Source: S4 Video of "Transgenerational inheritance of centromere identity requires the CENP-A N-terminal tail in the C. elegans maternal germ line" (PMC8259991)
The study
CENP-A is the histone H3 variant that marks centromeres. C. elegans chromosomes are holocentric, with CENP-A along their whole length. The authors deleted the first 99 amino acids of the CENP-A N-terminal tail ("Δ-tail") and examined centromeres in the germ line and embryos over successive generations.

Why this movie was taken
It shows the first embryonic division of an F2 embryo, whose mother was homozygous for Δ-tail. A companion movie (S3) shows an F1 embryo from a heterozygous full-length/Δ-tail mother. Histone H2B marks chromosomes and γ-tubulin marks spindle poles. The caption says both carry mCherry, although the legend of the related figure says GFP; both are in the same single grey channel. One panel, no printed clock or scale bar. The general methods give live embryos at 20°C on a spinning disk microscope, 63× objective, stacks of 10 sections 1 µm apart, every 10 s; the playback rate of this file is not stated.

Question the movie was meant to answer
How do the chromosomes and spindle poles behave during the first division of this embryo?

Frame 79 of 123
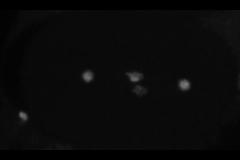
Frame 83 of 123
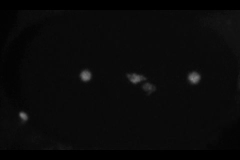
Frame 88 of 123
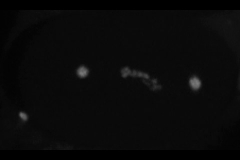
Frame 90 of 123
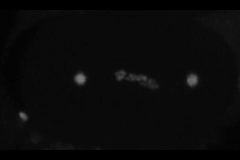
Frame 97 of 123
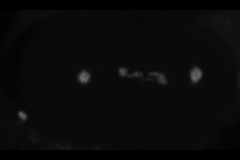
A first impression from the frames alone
Chromatin keeps stretching after the spindle stops elongating. Seen: pole spacing is nearly constant from about frame 88, yet the chromatin lengthens by about 10% more to frame 97, the anterior end first gains slightly on its pole, and the posterior end then gains on its own. Spindle elongation cannot explain this part. Inference: some force inside the spindle still acts on chromatin that carried too little load to restrain the poles, such as residual kinetochore attachments, lateral motor contacts, midzone pushing or microtubule flow. The start near the F1 anaphase time suggests that cohesion release makes the chromatin extensible.

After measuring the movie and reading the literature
Chromatin keeps stretching after spindle poles stop
In one worm embryo reported to build no kinetochores (the chromosomes' attachment sites), the chromosomes went on being drawn out and parted into two lumps after the two spindle poles had stopped moving apart; what pulls or pushes them was not tested.

The tests that would settle the cause could not be run: there is one F2 embryo with chromatin and poles marked, no microtubule or kinetochore marker in it, and no separase or KNL-1 perturbation. What follows is one embryo of one.

When kinetochores fail in the worm zygote, the poles part early because nothing in the middle holds them. The paper reports this for F2 embryos of Δ-tail mothers and plots the later plateau. The question is what the chromatin does once the poles stop.

It keeps lengthening. After removing repeated images, pole spacing is flat at 112-114 px from frame 86. From 88 to 97, about 50 s, chromatin lengthens 15-20% along the spindle and its contour 23%, with H2B total down only 4%. Straightening, thresholds and bleaching do not account for that. The order of the two ends is as described, but the anterior step is near frame scatter. The mass thins to a thread and opens into two lumps.

Some measurements go against a strong reading. Stretching began at about frame 83, before the plateau, and about two-thirds of the gain from 81 to 97 came while the poles were still moving 12 px further apart. Elongation can have contributed there, and delayed relaxation could explain the rest. The two parental masses are unequal at first (about 72:28) and the two lumps roughly equal at frames 100-103, but both ratios drift. The brighter mass visibly shears into both, so simple sorting of parental sets is unlikely; whether sisters separated cannot be told. After 97 only the posterior lump still nears its pole.

In the F1 control the sets move about 1 um poleward early in anaphase, at frame 91. Two clocks transfer that time to about frames 79-80 and 88 here; the onset at 83 lies between. This fits release of cohesion but does not test it.

The source of force is open. No chromosomal ROD-1 or HCP-4 is seen in other F2 embryos, yet traces could escape. Poleward motion that persists when the central spindle is broken is known in zygotes with kinetochores, and segregation without kinetochores is known in oocytes. The paper shows a still of the chromatin string but, in what I read, no measurement of it. Older kinetochore-null papers, unopened, may show the same. I class it as a new case of a known kind.

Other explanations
1. Delayed (viscoelastic) response to pole separation, about 20%. For: fastest stretch overlaps the last 12 px of elongation and then slows. Against: stretch exceeds the pole movement in that interval (18 versus 12 px), little stretch during the preceding faster pole motion, and posterior centroid still moving to about frame 110, some 140 s into the plateau.

2. Residual weak or merotelic kinetochore attachments, about 20%; this is a subtype of an internal force and is not excluded. For: merotelic chromosomes stretch in anaphase (PMC6303103). Against: paper reports no kinetochore, and no chromosomal ROD-1/HCP-4 is seen; traces could escape, and ROD-1 leaves in anaphase anyway.

3. Midzone pushing: untested. Central spindle assembly is said to need kinetochore components (Maton 2015, cited title only), which counts against it.

4. Anaphase-A-like poleward motion or microtubule flow on lateral contacts: untested. Zygotes with a broken central spindle show sustained poleward motion (PMC12621997), like the posterior half here, but with kinetochores; the anterior half does not show it.

5. Rotation or straightening: contributes before 88; not the whole cause afterwards, since contour grows 23%. About 5%.

6. Repeated frames, bleaching, thresholds: rejected for 88-97. Axial tilt or focus loss: not fully excluded in a projection.

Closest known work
Nearest opened: PMC12621997 (passages). Same: in the C. elegans zygote, poleward chromosome motion is separable from pole separation, and is sustained when the central spindle is broken. Differs: normal kinetochores; anterior motion larger, whereas here the posterior gains more. What is left as new: the stretch at constant pole spacing in 1 F2 Δ-tail embryo reported to lack kinetochores.

PMC8714079 (opened passages): KNL-2 phosphosite mutant and hcp-6 RNAi, same markers, anaphase bridges and slightly premature pole separation; kinetochores present, bridges attributed to condensation.

PMC6303103 (opened passages): kinetochore stretches from merotely; chromosomes attached.

PMC4481507, PMC5684144 (abstracts only): kinetochore-independent lateral-bundle segregation, and segregation by microtubule pushing, in oocyte meiosis.

Oegema 2001 and Maddox 2007 (kinetochore-null zygotes) are known only through citations, not opened; they may already show this.

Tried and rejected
Repeated frames: removed. Straightening only, 88-97: rejected by contour. Thresholds and bleaching, 88-97: rejected by SD and total signal. Simple sorting of the two parental sets: disfavoured by the visible split of the bright mass; the supporting mass ratios drift, so not excluded on numbers alone. My own first claim that pole separation is a poor driver for most of the stretch: withdrawn, because about two-thirds of the stretch precedes the plateau. Claim of equal halves: weakened to approximate. S2 as a repeat: not counted. S6/S8 cannot show chromatin shape. Searches for kinetochore-null zygotes returned no measurement of this behaviour; papers from 2001-2007 were not reached.

